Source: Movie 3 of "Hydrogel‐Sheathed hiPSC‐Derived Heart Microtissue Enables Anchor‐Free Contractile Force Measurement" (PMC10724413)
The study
The authors enclose human iPSC-derived cardiomyocytes (line 253G4), mixed with human ventricular cardiac fibroblasts in collagen, in a calcium alginate hydrogel sheath. The fibre is cut into 5 mm pieces that lie unanchored in culture wells. They use the bending angle of the piece, with a finite element model, to estimate the force made by the tissue.

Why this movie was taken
It illustrates the motion tracking used to measure the angle. It is a phase-contrast view of one piece: a clear sheath (nominally about 200 µm outer diameter) around a darker tissue core. The blue dot is the pivot point and the two red dots are motion points, followed by a Kanade-Lucas-Tomasi tracker; green lines join them. The printed number is the angle at the pivot, in degrees; 180 would be straight. The text describes this analysis on day 7 of culture; the movie's own day and any drug are not stated. No clock or scale bar.

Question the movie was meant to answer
Can tracked points follow the bending angle of the piece, and how does that angle behave over time?

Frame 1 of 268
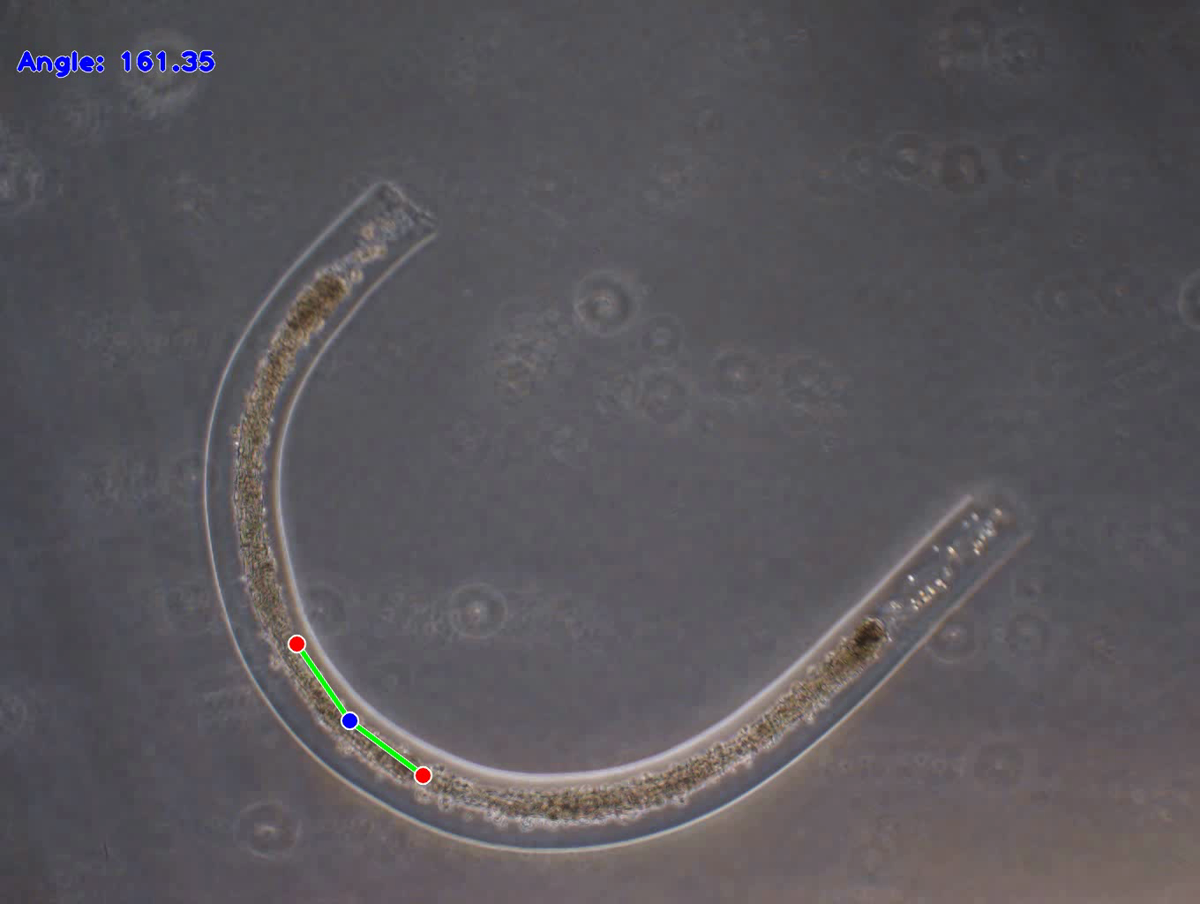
The system is a small cord of human heart tissue working against an elastic spring. Cardiomyocytes supply the beat: each action potential normally raises cytosolic calcium, myosin pulls on actin, the sarcomeres shorten, and calcium removal then lets them relax. Gap junctions usually spread excitation so that the cells shorten together. Fibroblasts grip and compact the collagen, adding slow, sustained tension and linking the cells mechanically. The alginate sheath cannot contract; it stores elastic energy as it bends and should push the tissue back when tension falls. Because the piece is unanchored, tension along a core lying off the sheath's axis becomes bending. A smaller pivot angle would therefore mean more shortening.

Here the cells already form one continuous cord, which has drawn back from both cut ends, leaving nearly empty sheath with stray cells and dense plugs at the cord's tips. That suggests compaction by the fibroblasts and collagen. The cord hugs the concave wall, where shortening would deepen the curve, and the piece is strongly arched, with a local angle of 161.35°. This probably reflects sustained tension, although curvature from fibre-making could contribute. One frame cannot show whether the tissue is beating, or at what phase.

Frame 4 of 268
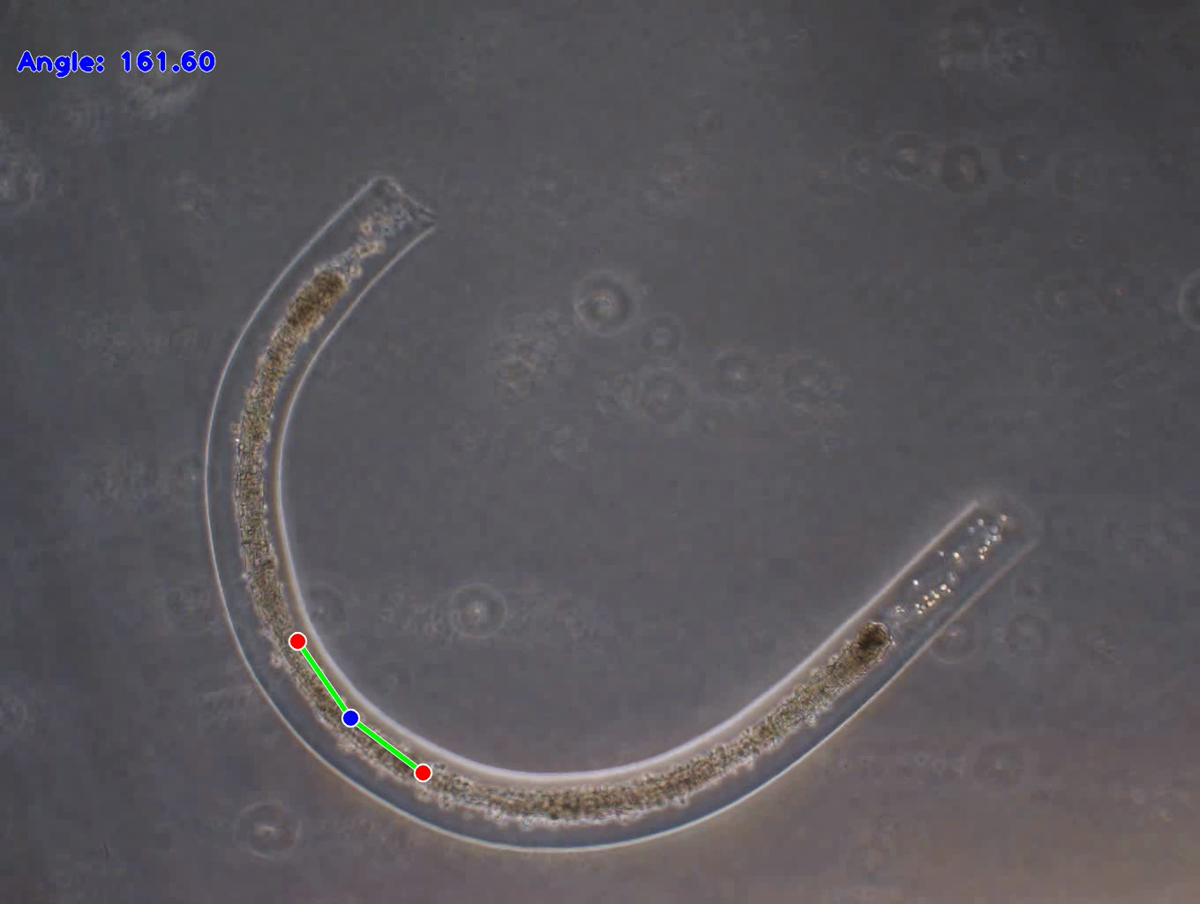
The tissue is probably relaxing: as tension in the cord falls, the bent alginate sheath springs back and opens the arch. The pivot angle reads 161.35° in the first two frames, which repeat the same image, then climbs to 161.53° and 161.60°. That change is small, but both free ends move apart, widening the gap between them by nearly 2%, while debris around the piece stays put. This argues against stage drift, and opposite movement of the two ends is hard to explain by a simple current. The ends travel furthest because slight unbending along the whole arch adds up toward them.

The cord and sheath move together, with no visible sliding at the cord's dense tip, so the tissue seems able to pass its load to the gel. Underneath, the cardiomyocytes are probably clearing calcium into the sarcoplasmic reticulum and out of the cell, letting myosin release actin. If so, recording began partway through a beat, but one opening cannot establish a rhythm. Most of the curve remains, consistent with sustained tension or built-in curvature.

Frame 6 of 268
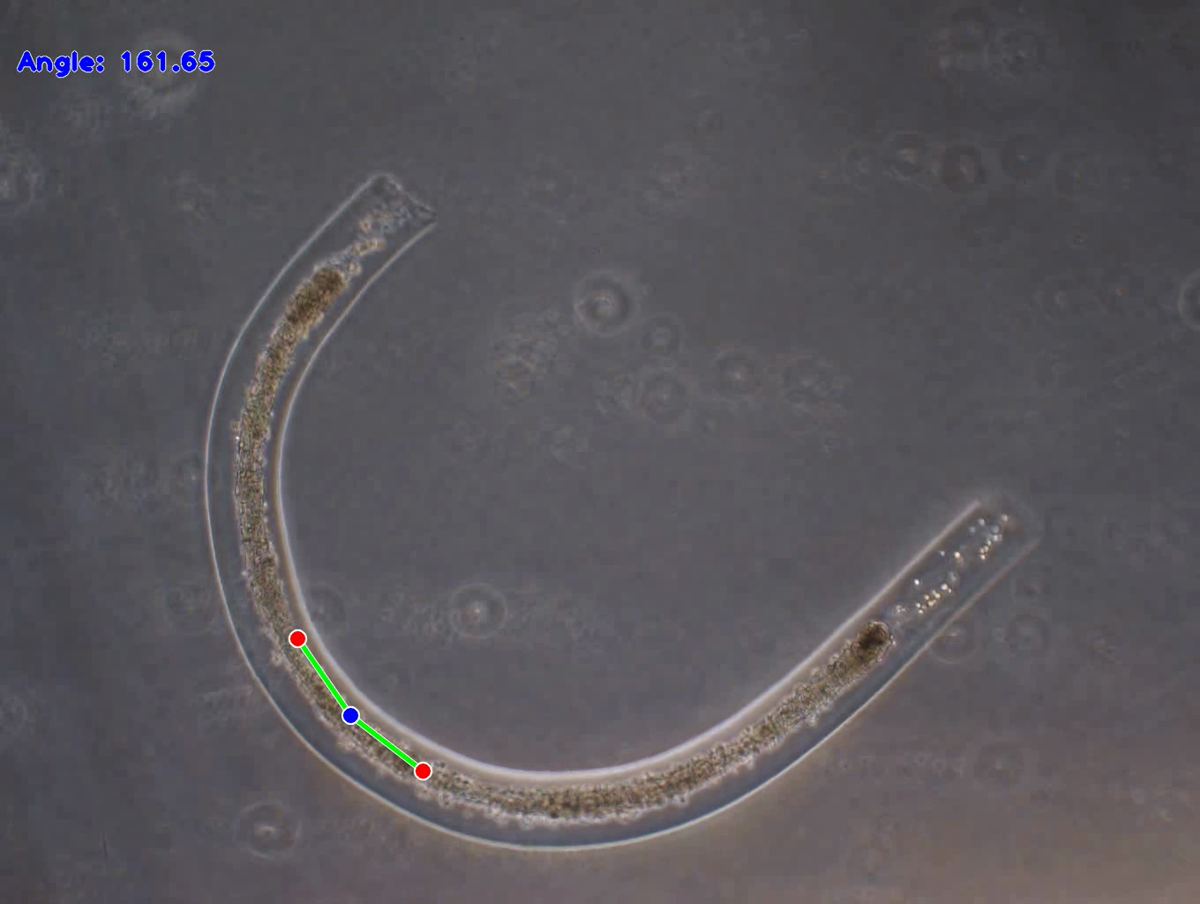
The tissue has probably entered late relaxation, with little active tension left to lose and the sheath's recoil slowing. The pivot angle goes from 161.60° through 161.55° to 161.65°, a wobble too small to count as either renewed shortening or clear further opening. The gap between the ends still widens, but by only about 0.3%, so unbending continues at a crawl that the local angle barely registers.

The middle of the arch also shifts slightly toward its concave side while nearby debris stays in place. A free piece has no anchor to push against, so if its arms swing outward, drag and inertia should make its middle move the opposite way. That could account for part of the shift, but the three tracked points and the rest of the cord travel almost together, so the whole piece also seems to be drifting.

Inside the cells, calcium is probably nearing its resting level and few cross-bridges still cycle. The arch remains deep, so most of its curvature does not depend on this brief change in tension.

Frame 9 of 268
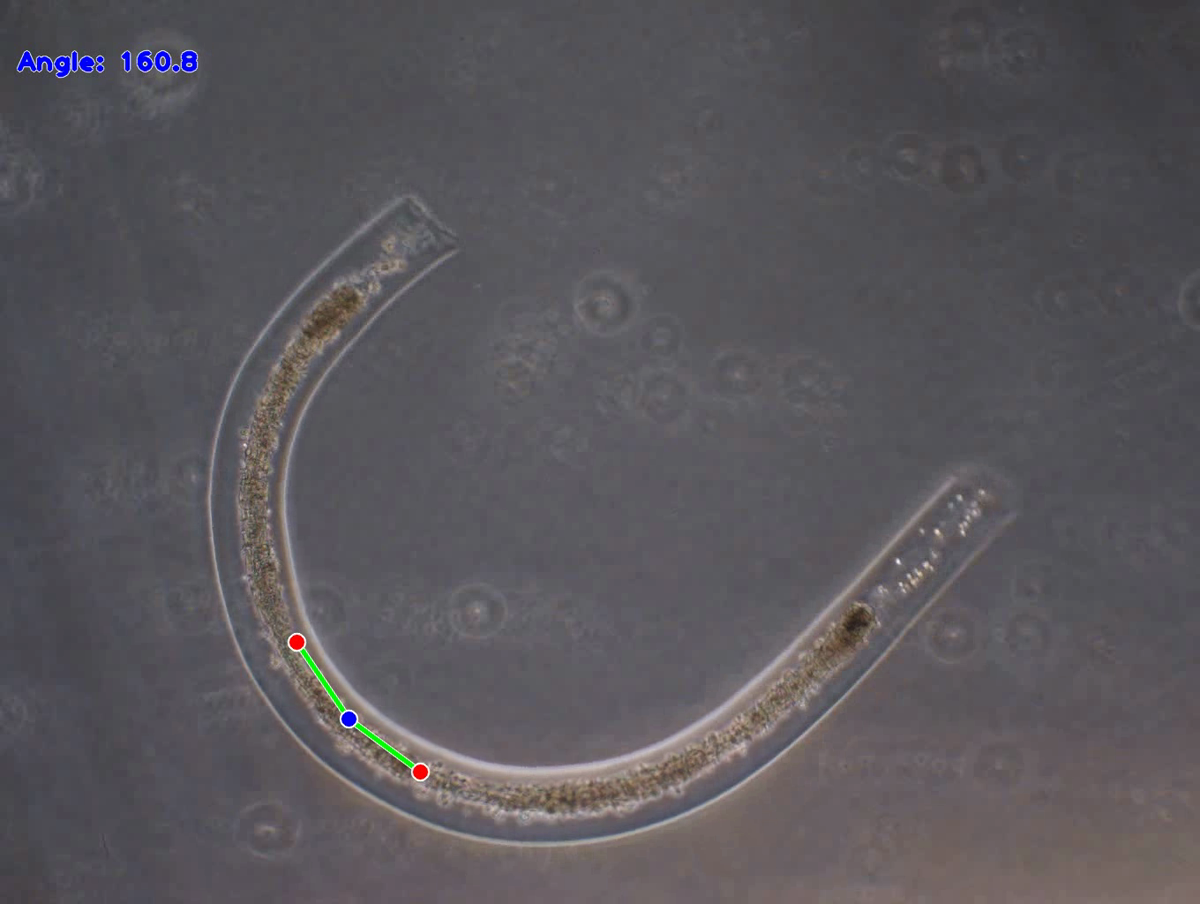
The heart tissue contracts: the cardiomyocytes shorten almost together and bend the sheath more tightly. The pivot angle holds at 161.63°, then drops to 161.04° and 160.8°, well beyond the earlier wobble. Both arms swing inward, narrowing the gap between the ends by roughly a tenth, while the tracked part of the arch shifts slightly outward and debris stays put, as expected of a free piece bending itself. The local angle is small because it samples only a short stretch of a bend spread along the cord.

The arms blur as they start moving, then sharpen again, so the fastest motion is brief. Closing is faster than the earlier opening, which supports relaxation as the reading of those frames. Both arms closing together suggests excitation crosses the cord within about a frame, probably through gap junctions, with calcium entry and store release switching on cross-bridges. Whether the trigger is spontaneous or paced is not shown. The dense tip still moves with the gel, so force is reaching the sheath.

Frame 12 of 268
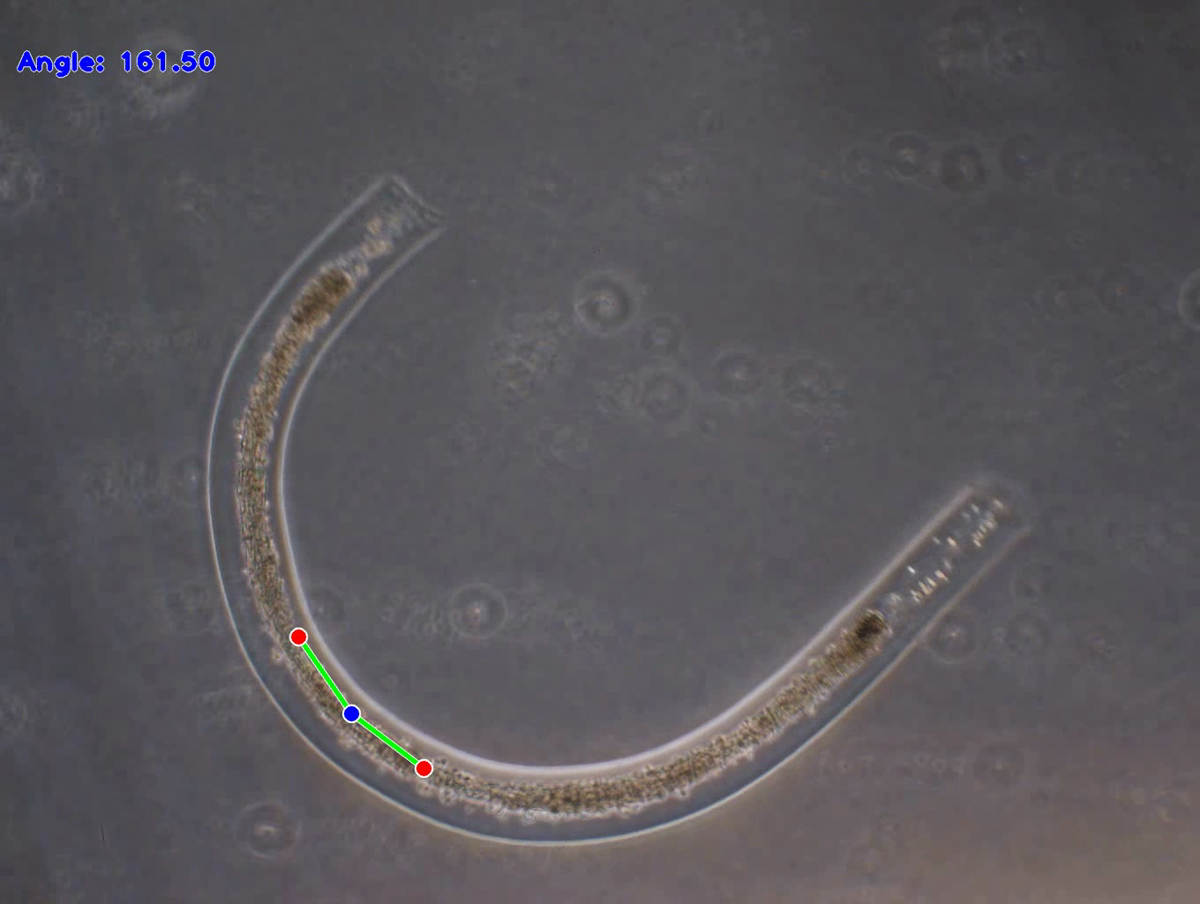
The cardiomyocytes reach peak contraction and then relax, letting the bent sheath spring open. The pivot angle barely falls further, from 160.8° to 160.7°, while the arms nearly stop and the stray cells near the tip look sharp, as expected when active tension balances the sheath's elastic resistance. It then rises to 160.93° and 161.50°. Both ends swing apart, recovering about 70% of the earlier closing. The tracked middle shifts back toward the concave side, partly because a free piece is unbending itself and partly because the whole piece is drifting that way.

Recoil starts gently, then quickens, probably as falling calcium lets cross-bridges detach faster than they reform; pumping into the sarcoplasmic reticulum and sodium–calcium exchange usually do this. The largest opening step of the angle (0.57°) nearly matches the largest closing step (0.59°), but the ends tell a clearer story: closing covered about 60% of the swing in its fastest frame, opening about 40%. Contraction is therefore faster than relaxation, as is usual in heart muscle. The dense tip still travels with the gel, and most of the bend has already been undone, so it looks largely elastic and reversible.

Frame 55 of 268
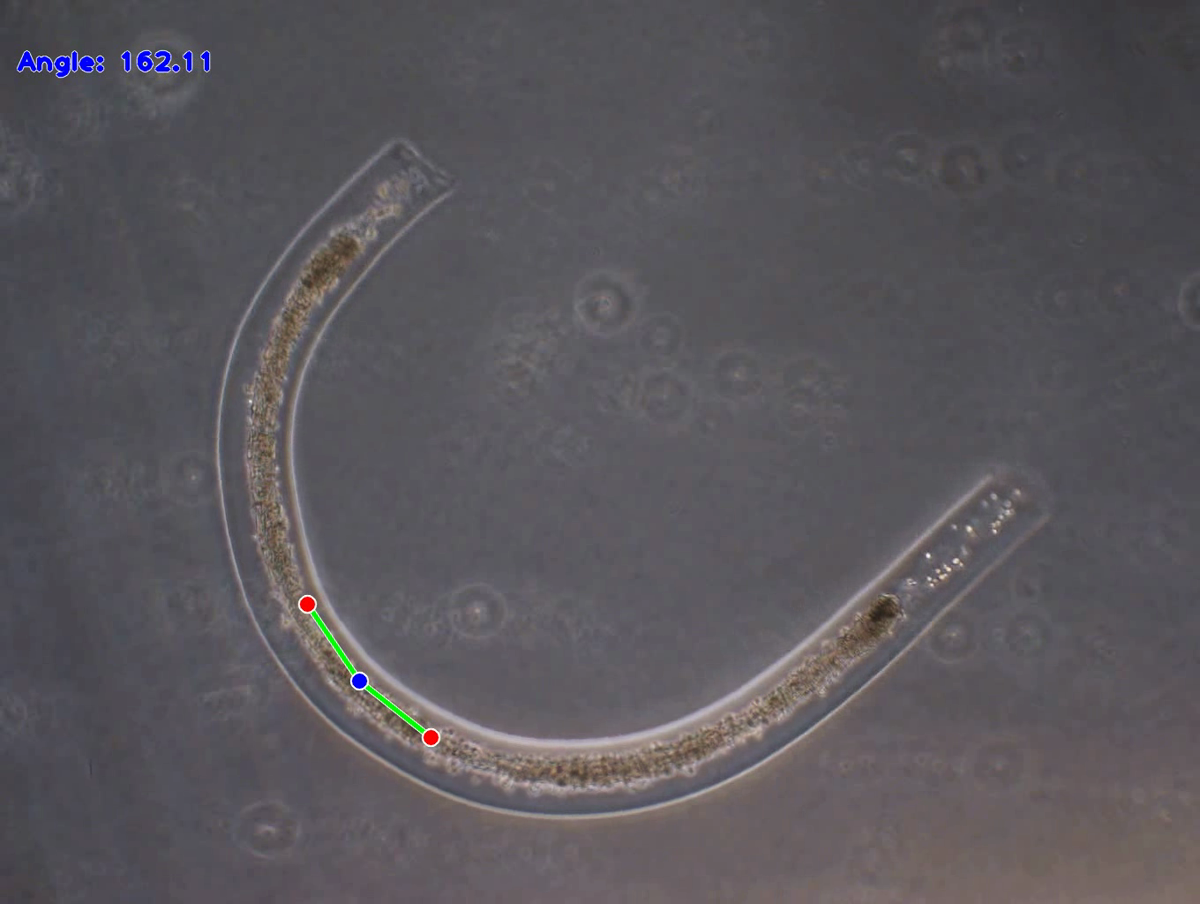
The tissue is beating with a steady rhythm, and the whole piece is now travelling across the well. The latest beat takes about 10 frames, close to the spacing seen at the start, and four beats separate the two views. The angle falls from 162.32° to 161.13°, regains most of that within two frames, then creeps up, which fits quick cross-bridge release followed by slow elastic recovery.

Meanwhile the piece has moved about four-tenths of a sheath width, mainly toward its open side, with slight rotation, while debris stays put. During this beat the middle gains more ground in opening than it loses in closing, so unequal drag or floor friction may turn bending into crawling; a steady drift remains possible.

Relaxed and contracted angles are both about half a degree higher. The gap between the relaxed ends is only about 1% wider, roughly a quarter of what the first beat would predict for that change. Subpixel tracker slip, or straightening confined to the tracked stretch, could supply the rest, so a general loss of sustained tension is unproven.

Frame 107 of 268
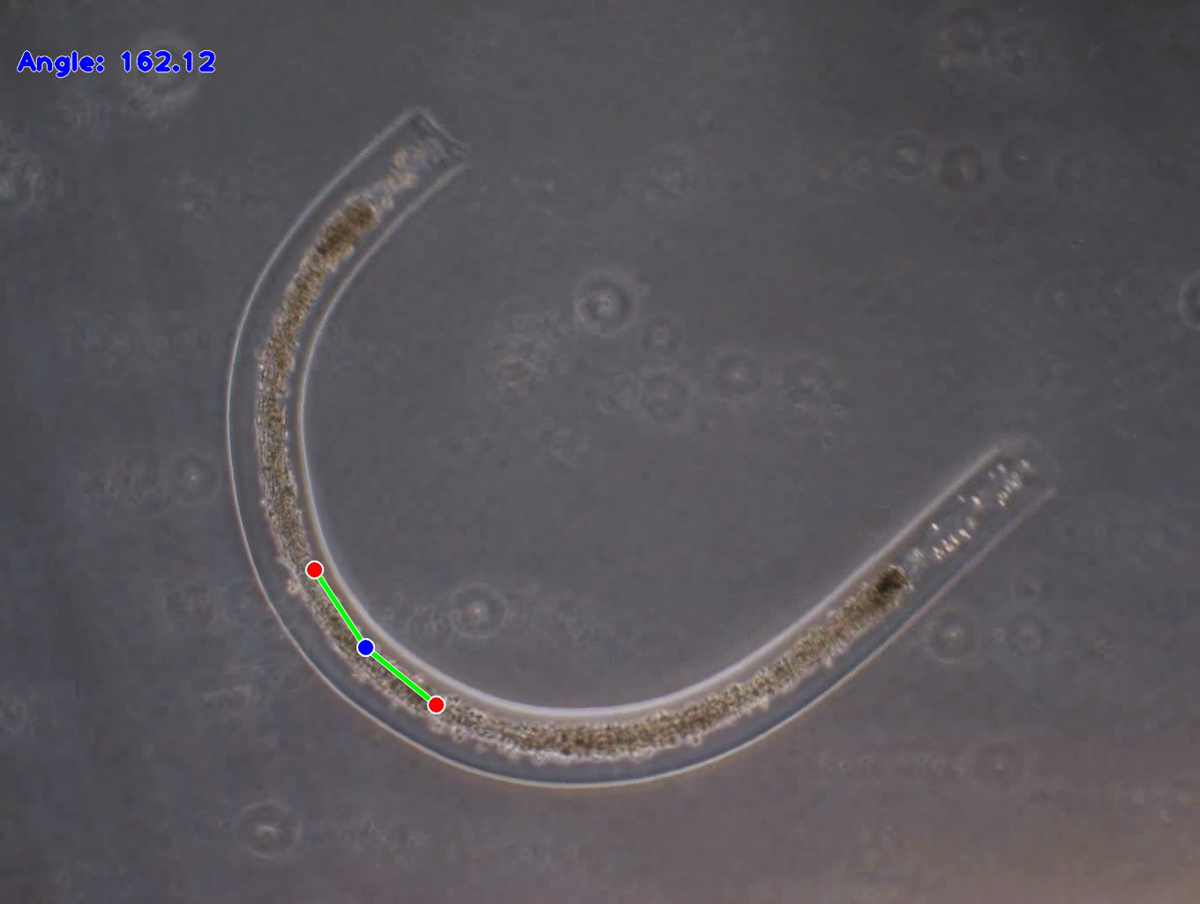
The tissue keeps its rhythm and strength while the piece travels on. The latest beat spans about 11 frames, and five beats separate the two views. The angle falls from 162.65° to 161.44°, a swing of 1.21° against 1.19° before. Such repeatable shortening suggests calcium release, cross-bridge force and cell coupling are holding up, with no sign of fatigue.

The relaxed and contracted angles have both risen by about a third of a degree. An equal shift at both extremes points to a changed baseline, not a weaker beat: either sustained tension has eased slightly or the tracked points have slipped by a fraction of a pixel.

The piece has moved another four-tenths of a sheath width toward its open side, rotating slightly, while debris stays put. It usually keeps gliding late in relaxation, when the angle is nearly flat, and is pushed back only briefly during contraction. That weakens my crawling idea: a gentle current carrying a beating piece would look much the same.

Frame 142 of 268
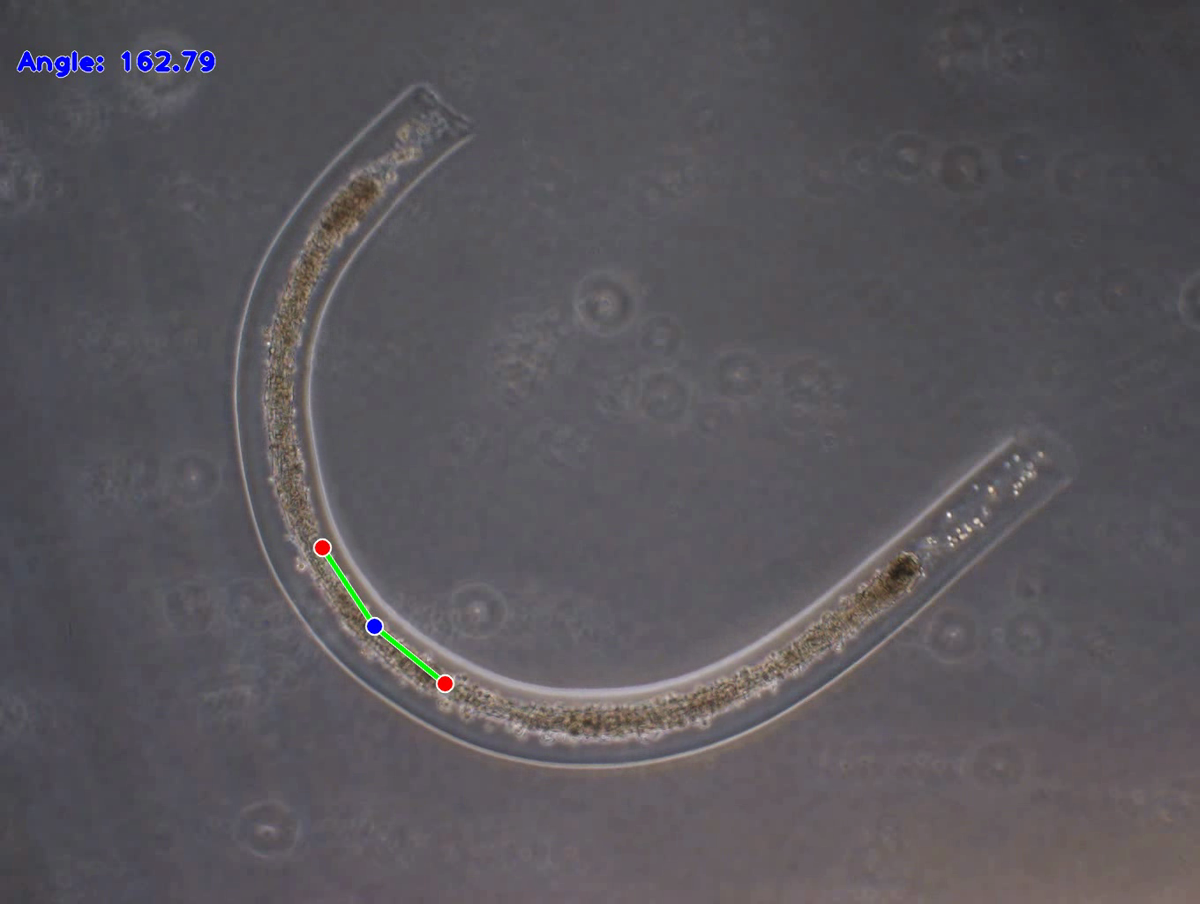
The cardiomyocytes keep contracting with much the same strength, but their rhythm is beginning to slow. Three beats separate the two views, and their spacing stretches from about 11 to nearly 12 frames, with the extra time spent at rest. The latest contraction takes the angle from 163.05° to 161.72° and regains about 70% of that within two frames. The 1.33° swing slightly exceeds the earlier 1.21°, but late relaxation alone wobbles by about 0.2–0.3° and the ends close by nearly the same fraction, so stronger contraction is not shown. Calcium cycling and cross-bridge release within each beat therefore seem stable, and the cord's dense tips show no further retraction.

Both angle extremes have crept up again, by about 0.3–0.4°. At matched relaxation the gap between the ends is only about 1% wider, roughly a third of what early beats would predict for this angle change, so tracker slip or a local change looks likelier than a general easing of sustained tension.

The piece has travelled about another 0.3 sheath widths at a nearly unchanged rate. A steady current fits, but regular beats could also produce steady crawling.

